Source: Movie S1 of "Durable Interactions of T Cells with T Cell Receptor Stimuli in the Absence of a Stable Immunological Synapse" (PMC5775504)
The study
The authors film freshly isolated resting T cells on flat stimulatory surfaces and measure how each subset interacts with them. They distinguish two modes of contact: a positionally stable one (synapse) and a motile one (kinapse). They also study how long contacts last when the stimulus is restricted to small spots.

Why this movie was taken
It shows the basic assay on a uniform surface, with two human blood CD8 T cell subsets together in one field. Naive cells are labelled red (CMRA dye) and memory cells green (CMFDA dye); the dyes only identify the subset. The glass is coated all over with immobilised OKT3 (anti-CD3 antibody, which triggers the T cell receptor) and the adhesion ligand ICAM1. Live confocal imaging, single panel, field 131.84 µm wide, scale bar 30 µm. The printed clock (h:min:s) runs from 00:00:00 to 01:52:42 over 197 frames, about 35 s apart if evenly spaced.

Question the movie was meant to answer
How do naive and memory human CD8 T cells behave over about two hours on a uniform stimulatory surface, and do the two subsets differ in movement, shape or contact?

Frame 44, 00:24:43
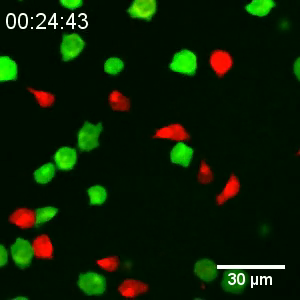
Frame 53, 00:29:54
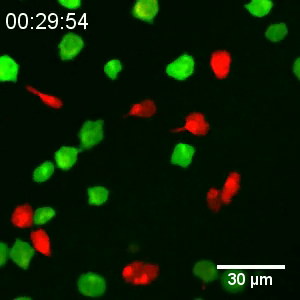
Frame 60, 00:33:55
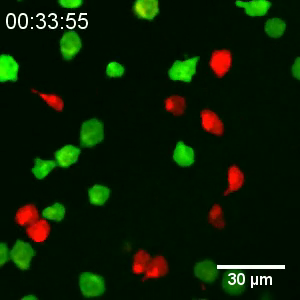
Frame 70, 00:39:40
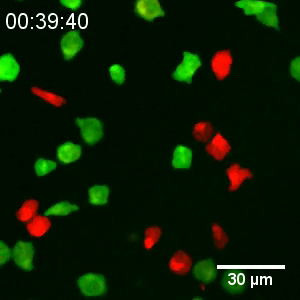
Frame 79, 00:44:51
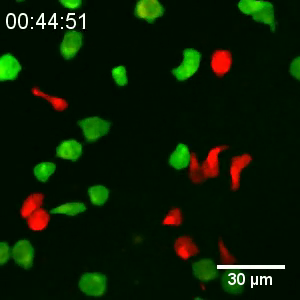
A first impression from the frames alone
A memory cell counted as stable is a slow, persistent kinapse that gradually speeds up. Seen: this small contact creeps on a nearly constant heading by roughly 40-45 µm over about 87 min (about 0.5 µm/min), with its bright body at the trailing side. By eye its speed rises from about 0.25-0.3 µm/min before 00:40 to about 1 µm/min around 01:30-01:45. It then nearly stops close to another memory cell with a rear tail drawn out. Large neighbours stay fixed, so this is not stage drift. It usually falls below 1 µm/min, so the interval-based classification mostly called it anchored. Inference: there may be a third mode, polarised and persistent but slow, that a synapse/kinapse split hides.

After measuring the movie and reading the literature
A supposedly parked T cell slowly crawls
On a stimulating surface where most memory T cells stay put, one small memory T cell crept in one direction for nearly 90 minutes and slowly sped up, a behaviour that the study's stable-or-motile score labels partly as stable.

What cannot be said first: no other movie shows memory cells on a uniform coat, there is no actin or contact imaging, the authors' script was not run, and 13 memory tracks are too few to test for a separate mode.

The observation itself is confirmed for one cell. A small memory cell settles and spreads at 00:24:43 and can be followed to the end without an identity swap. It moves 44.8 µm net in 88 min; random headings would give about 6 µm. It creeps rather than jumps: 17 of 17 five-minute windows advance, and 16 of 17 exceed the wobble of six anchored neighbours, which moved about 2 µm or less on that axis. The brightest part stays at the rear, and a tail is drawn out during the final stall. Speed rises from about 0.2 to 0.85 µm/min, then falls.

The interpretation is partly supported. The paper does not classify by interval speed but by whether a track stays in a small zone. Coded as written, that rule gives this cell 0.46, or 0.64 with repeated trimming: mixed, more stable early than late. Simulated straight creepers are called fully stable at 0.1 µm/min, and between 0.2 and 0.5 µm/min the score swings with the trimming detail. But the behaviour is not hidden from the paper. Figure 1A Track 4 shows a slowly relocating cell scored mostly stable, Figure 1E plots many mixed memory cells, and Figure S2a,b plots a graded sampling efficiency on this same surface. By my version of that measure the target scores 0.113, and 0.095 even early, against 0.061-0.075 in six anchored cells.

A third mode is not needed. By a post-hoc rule, slow directed creep is present in 3 of 13 memory tracks and also in 1 of 8 naive tracks. Memory displacements grade from anchored to fast with no obvious gap. The likeliest account is the slow end of ordinary kinapse crawling. Acceleration is clear in 1 of the 3 memory creepers; pooled memory speeds are flat, so a waning stop signal is conjecture. A naive cell touched it late with little change in speed, and another had passed earlier on a parallel path, so guidance is unlikely but not excluded.

Polarisation of established contacts is known in mouse naive CD4 cells within 20 min. What remains new is one measured long creep and a modest caution about scoring. Next: run the authors' script and a directionality test on all their memory tracks.

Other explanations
Distinct third mode: about 0.08. For: long slow persistence in 3 of 13 memory tracks. Against: no obvious gap in speeds, and the target passes smoothly from 0.17 to 0.86 µm/min. Not excluded, because 13 tracks cannot test bimodality.
Stop-and-go between true synapse and kinapse: about 0.07. For: slower spell near frames 136-149 and a final stall. Against: 17 of 17 five-min windows advance.
Passive push, flow or guidance: about 0.07. For: a naive cell passed earlier on a parallel path about 5-7 µm to the side, naive cells were within 6 µm in frames 146-160, and the target drifted the same way while settling. Against: creep begins 100 frames before the contact; speed 0.75 with and 0.67 µm/min without contact; headings of other mobile cells are scattered. Guidance by the earlier trail before they diverge is weakened, not excluded.
Drift, identity swap or segmentation artefact: under 0.03. CMFDA dims and shrinks a fixed-threshold mask, but adaptive area is 40 to 35 µm2.

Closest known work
Nearest: PMC5775504 (opened; source). Same cells and assay, mixed stability indices, graded sampling efficiency, a slowly relocating track scored stable. Left as new: one measured 45 µm accelerating creep of a memory cell, and the dependence of the score on trimming for slow directed motion.
PMC7049817 (opened, passages): mouse naive CD4 T cells on anti-CD3/ICAM1 coverslips form symmetric contacts (5 min) that polarise by 20 min. Same kind of transition; different cells, faster, mainly shape readout.
PMC6643047 (opened, passages): an immature synapse becomes a stable synapse or a motile kinapse; human memory CD8 cells have high synapse propensity. No slow track in the passages read.
PMC4323926 (opened, passages): the tracking tool, 0.5 µm/min cut and within-population heterogeneity.
PMC6743022 (opened, passages): in vivo, a range of contacts split by a 4 µm/min threshold.
PMC3421155 (abstract only): myosin IIA loss raises motility on bilayers; a perturbation.

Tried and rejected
Rejected for the target: stage drift, identity swap, jump-and-rest, random-walk null; naive-cell push and common flow are unlikely, trail guidance only weakened.
Came out against the reading: general acceleration of memory cells not found; creep not memory-specific (1 of 8 naive tracks); the paper's sampling efficiency already distinguishes the target from anchored cells; stability index only mixed.
Limits: the creep criterion was set after seeing the tracks; several tracks contain tracker joins or steps over 3 µm; my index code follows the written method, not the authors' script; S2 and S4 lack the condition.

